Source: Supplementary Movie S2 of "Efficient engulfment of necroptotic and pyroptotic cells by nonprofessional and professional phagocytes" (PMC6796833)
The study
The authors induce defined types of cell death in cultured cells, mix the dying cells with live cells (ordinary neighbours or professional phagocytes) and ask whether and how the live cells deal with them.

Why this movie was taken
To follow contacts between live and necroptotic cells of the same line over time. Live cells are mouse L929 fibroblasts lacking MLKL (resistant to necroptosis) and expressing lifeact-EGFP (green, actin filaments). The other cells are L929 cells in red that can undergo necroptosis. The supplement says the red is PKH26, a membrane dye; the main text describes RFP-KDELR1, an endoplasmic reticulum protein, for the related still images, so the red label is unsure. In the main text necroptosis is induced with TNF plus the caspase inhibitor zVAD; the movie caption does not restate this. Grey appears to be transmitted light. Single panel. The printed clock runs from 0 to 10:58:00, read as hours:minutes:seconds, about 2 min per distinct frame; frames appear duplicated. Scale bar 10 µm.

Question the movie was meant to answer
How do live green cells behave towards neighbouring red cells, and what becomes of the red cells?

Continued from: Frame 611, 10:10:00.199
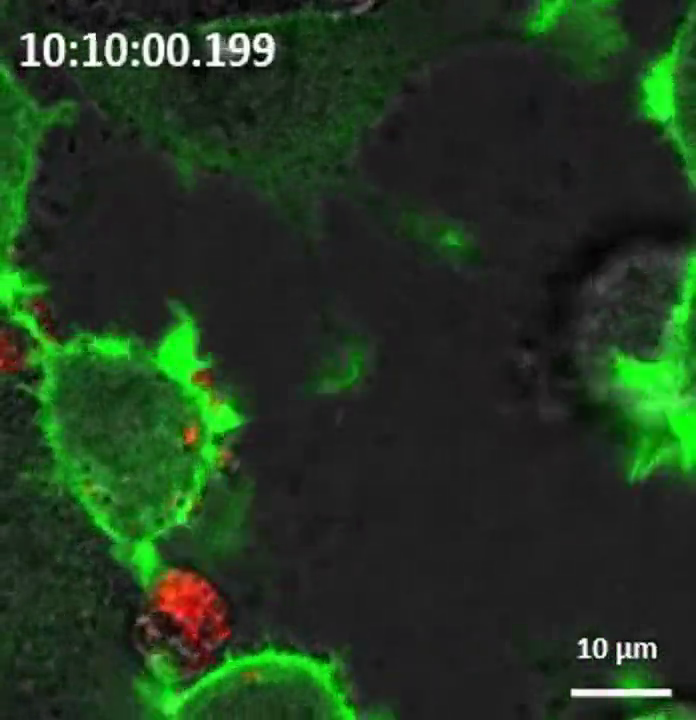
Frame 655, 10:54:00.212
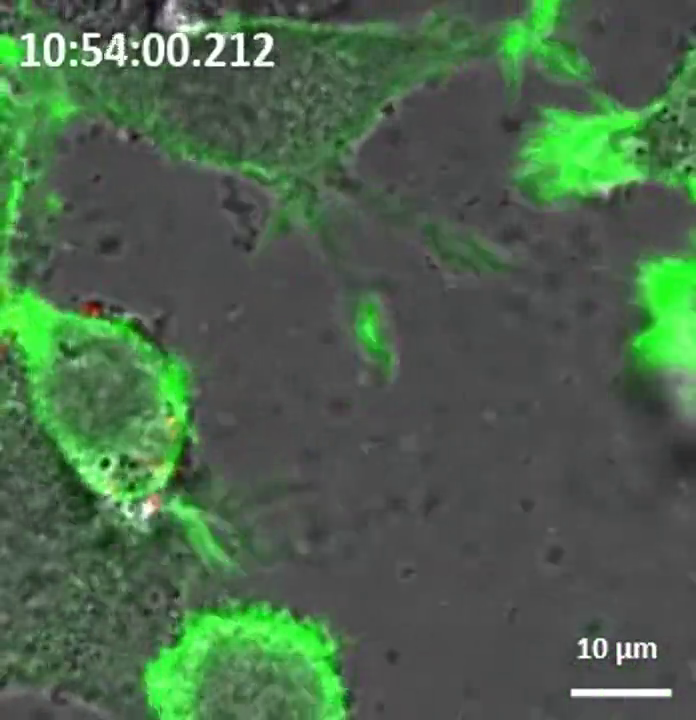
The central live fibroblast pulls the corpse up to its lower pole, then loses it from view without visibly engulfing it. Actin covers one flank of the corpse at 10:16, but by 10:24 it is bare, strongly labelled and held against the pole, clear of the lower neighbour, which supports traction by the central cell over pushing. At 10:28-10:30 a dense actin knob presses on the corpse again, and at 10:32 the process splits into fingers beside it as it pales. At 10:34-10:36 actin spreads over the corpse just as its label fades and a dark halo appears, and by 10:38-10:40 only the fingers remain. The halo suggests that it rose out of focus, perhaps still gripped, so a late engulfment is not excluded; but no comparable body appears inside the cell. The granular material at the pole at 10:48-10:54, with one labelled speck, could be part of it or torn-off debris.

Small labelled granules persist inside the cortex, and by 10:54 some lie near dark vacuole-like spots at that pole. These could be phagosomes or macropinosomes, but the changed focus and brighter transmitted light may simply reveal them. Uptake of fragments remains likelier than uptake of the whole corpse.

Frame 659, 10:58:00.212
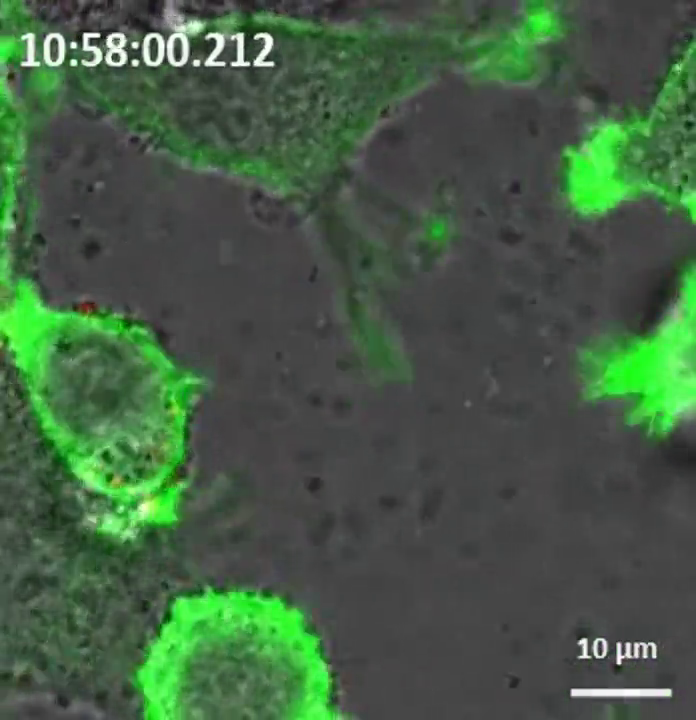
The central live fibroblast reels its actin process back to the pole where the corpse debris is held. The process, nearly 10 µm long at 10:54, shortens to a dense knob about 4 µm across by 10:58, and actin signal now overlaps the labelled speck in the debris. This could be the start of another small bite or simple retraction; the granular material still lies outside the main cortex. The dark vacuole-like spots inside that pole persist and look more numerous, so they are probably real vesicles, but few clearly contain label, and their identity as phagosomes is unproven.

The other live cells extend and retract fans and thin processes within 2-4 min with no labelled target in reach, so much of this actin activity is ordinary exploration.

Over nearly 11 h, these fibroblasts contact, pull and fragment necroptotic neighbours and probably ingest small pieces, but no complete engulfment of a whole corpse is demonstrated in this field.

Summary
Necroptosis-competent L929 cells died asynchronously among MLKL-deficient L929 fibroblasts, most of which stayed intact and motile. The live cells handled the dying cells with actin-driven protrusions and adhesion, and probably with actomyosin pulling. From 0:28 neighbours pressed actin against a sharp-edged labelled cell, which swelled and turned granular by 0:50-0:58. Two neighbours gripped it again from 1:14, drew it out at 1:20, and by 1:22-1:34 it was a folded sac strung between live cells. One neighbour then pushed actin into the remnant (1:40-2:48) and broke its labelled half into granules. Most granules stayed on the live cell's surface, but a few lay inside its cortex from about 8:06, and the debris shared with another live cell was pulled apart by 9:32.

Another corpse, about 10 µm across, was repeatedly capped by one or two neighbours (5:14, 5:38, 6:00, 6:44, 7:32-7:42, 9:42-9:48). Each partial cup withdrew within minutes. The central cell apparently pulled this corpse to its lower pole between 10:08 and 10:24; actin lay over it at 10:34-10:36 as it left focus. A smaller corpse beside the thin spread cell (3:06-3:50) appeared inside that cell's outline from about 3:54. Much of the actin activity faced no target, so ordinary exploration probably produced many encounters.

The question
The movie answers the question partly. Live fibroblasts clearly touch, grip, pull and fragment necroptotic neighbours (1:14-1:34, 1:40-2:48, 9:04-9:32, 10:08-10:24), so a dying cell can be ripped apart by the live cells around it. Uptake of small pieces is likely, because labelled granules persist inside the central cell's cortex at 8:16, 9:32 and 10:02. In the companion movie, made with the same kinds of cells, live cells that grip corpses come to carry many labelled granules through their cytoplasm; here only a few accumulate. The labelled cells become granular corpses; one is broken up, while another stays largely bare at 5:26, 8:16 and 9:32. No complete engulfment of a whole corpse is demonstrated. The body within the thin spread cell's outline is the best candidate, but it may have lain on that cell and later looked wedged between two cells. A single focal plane, drifting focus and cells leaving view prevent proof of either internalisation or its absence. The movie has no marker of membrane rupture or phagosome acidification, and no comparison with untreated cells.

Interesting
1. Live cells stretch a fresh corpse between them (1:14-1:34), tear shared debris (9:04-9:32), and a shortening process seems to reel in a corpse (10:08-10:24). Neighbours may reduce corpses to edible sizes by force. Confidence is fairly high for the stretching and tearing and moderate for the reeling. Myosin II inhibition should reduce all three, and laser cutting of a process should release tension.

2. Small fragments appear to enter while cups on the larger corpse stall. Size may limit these cells, though weak ligand display or incomplete membrane failure could also explain it. Confidence is low to moderate. Feeding phosphatidylserine-coated beads of graded size, with z-stacks and a pH-sensitive label, would separate these explanations.

3. One corpse, if tracked correctly through its exits from focus, stays cohesive for about five hours (5:14-10:24), with label often concentrated in one half. Internal membranes may collapse into a durable mass after necroptosis. Confidence is moderate for cohesion and low for the cause. Separate ER and plasma-membrane markers plus a dye reporting permeability, followed by electron microscopy, would test it.

